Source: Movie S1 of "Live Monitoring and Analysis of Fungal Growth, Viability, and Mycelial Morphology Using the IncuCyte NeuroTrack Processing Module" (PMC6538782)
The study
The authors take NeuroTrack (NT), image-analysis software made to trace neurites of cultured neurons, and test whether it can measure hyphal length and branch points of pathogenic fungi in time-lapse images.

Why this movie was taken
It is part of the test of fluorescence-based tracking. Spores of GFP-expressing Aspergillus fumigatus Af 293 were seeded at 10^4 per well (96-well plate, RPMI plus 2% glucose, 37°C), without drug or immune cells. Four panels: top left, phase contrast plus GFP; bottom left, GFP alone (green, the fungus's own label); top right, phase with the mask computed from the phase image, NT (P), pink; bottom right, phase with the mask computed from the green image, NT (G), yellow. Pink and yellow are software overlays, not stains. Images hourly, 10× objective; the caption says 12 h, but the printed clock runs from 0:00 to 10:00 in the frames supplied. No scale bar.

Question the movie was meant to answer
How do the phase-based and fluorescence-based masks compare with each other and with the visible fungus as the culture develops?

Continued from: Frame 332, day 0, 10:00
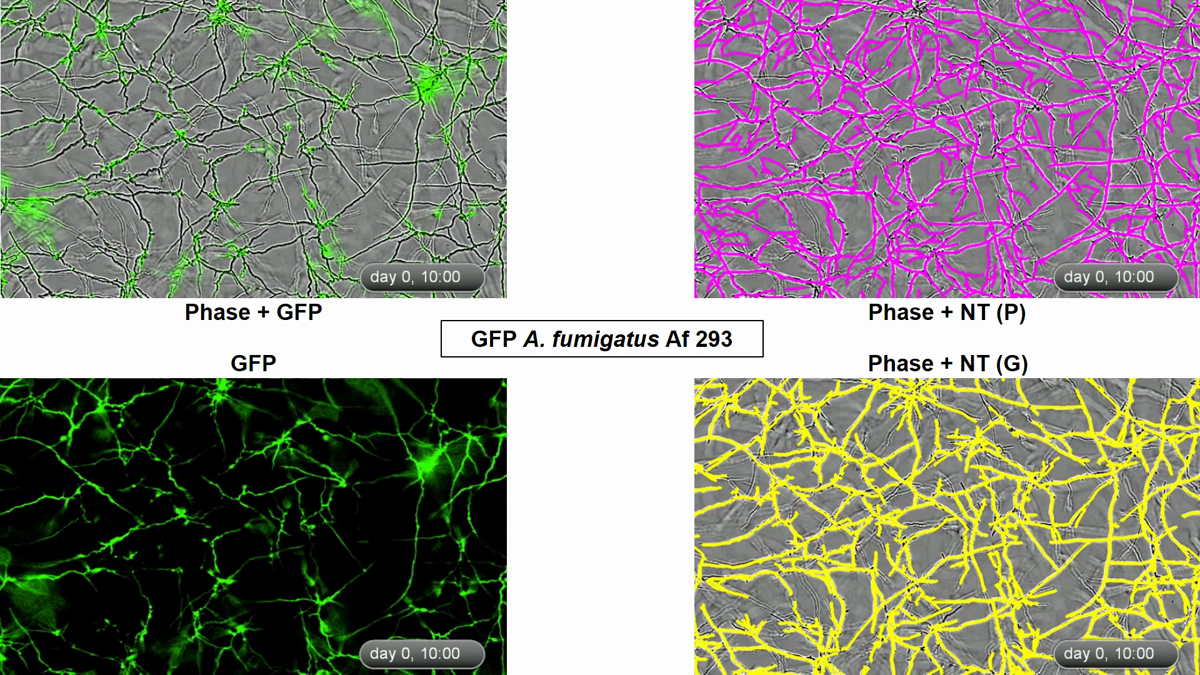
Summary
*Aspergillus fumigatus* grows from conidia that germinate and then extend as tubes, with vesicles delivering membrane and wall-building enzymes to each tip; branching adds tips, so total length can rise ever faster. That machinery is known from other work; the movie shows its outcome. At 0:00 the cells are compact or short rods, probably early germlings. By 2:00 nearly all are wavy tubes, and by 4:00 they are branching hyphae that touch neighbours. From 5:00 to 7:00 side branches fill the gaps and build a continuous mesh, while pale, broad hyphae multiply outside the focal plane. In-focus growth slows by 7:00, and from 8:00 to 10:00 even free tips in the sharp layer stand almost still. Blurred texture still spreads, ever more slowly, so the mat probably thickens at a falling rate. GFP fills the early tubes, peaks around 6:00, then falls in many hyphae that remain sharp, while some clumps stay bright. No breakage is visible, and nothing clearly indicates death.

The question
The movie answers partly. At 0:00, NT (P) skips about a third of the bodies, while NT (G) finds nearly all; both overdraw the cells they mark. The masks agree best with each other and with the fungus at 2:00–4:00, when hyphae are mostly separate and in focus. From 5:00, NT (P) traces both edges of some blurred hyphae and misses others; its traced length peaks at 7:00, falls about 6% by 9:00 and partly recovers at 10:00 without matching fungal change. NT (G) peaks at 6:00, then declines slowly by under a tenth, omitting many pale hyphae and adding spurs around clumps. The plateau has two sources: sharp tips really slow, and blurred growth is missed. Neither mask captures the whole mat. Without exported mask values, replicates or a depth-resolved reference, the size of the error cannot be judged.

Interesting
1. After 6:00 many sharp, continuous hyphae lose GFP, thin ones most; one empties along its middle while its end stays bright. Less cytoplasm, vacuoles, lower expression or bleaching could explain this; defocus cannot explain the sharp ones. The dimming is clear, its cause uncertain. Confocal stacks with wall and vacuole dyes, plus a second cytoplasmic reporter, would separate these.

2. Pale, soft-edged tips appear by 3:00 and spread, while in-focus tips later stop. In static liquid culture this fungus is known to form a basal mat and then grow vertically toward the surface [PMC8389518], so growth may have shifted upward as oxygen or nutrients fell, or the whole culture may have slowed. I am confident of the arrest in focus, not of its cause. Z-stacks under different oxygen levels and medium depths would test this.

3. Hyphae from separate germlings repeatedly meet. Many cross with no obvious avoidance, but one tip ends at another hypha's side by 8:00, with a lasting GFP spot there. That may be fusion, simple overlap, or a tip that stopped for other reasons. Contact is clear in projection; fusion is unknown. Mixing GFP and red-fluorescent strains, then bleaching GFP near contacts, would reveal exchange.

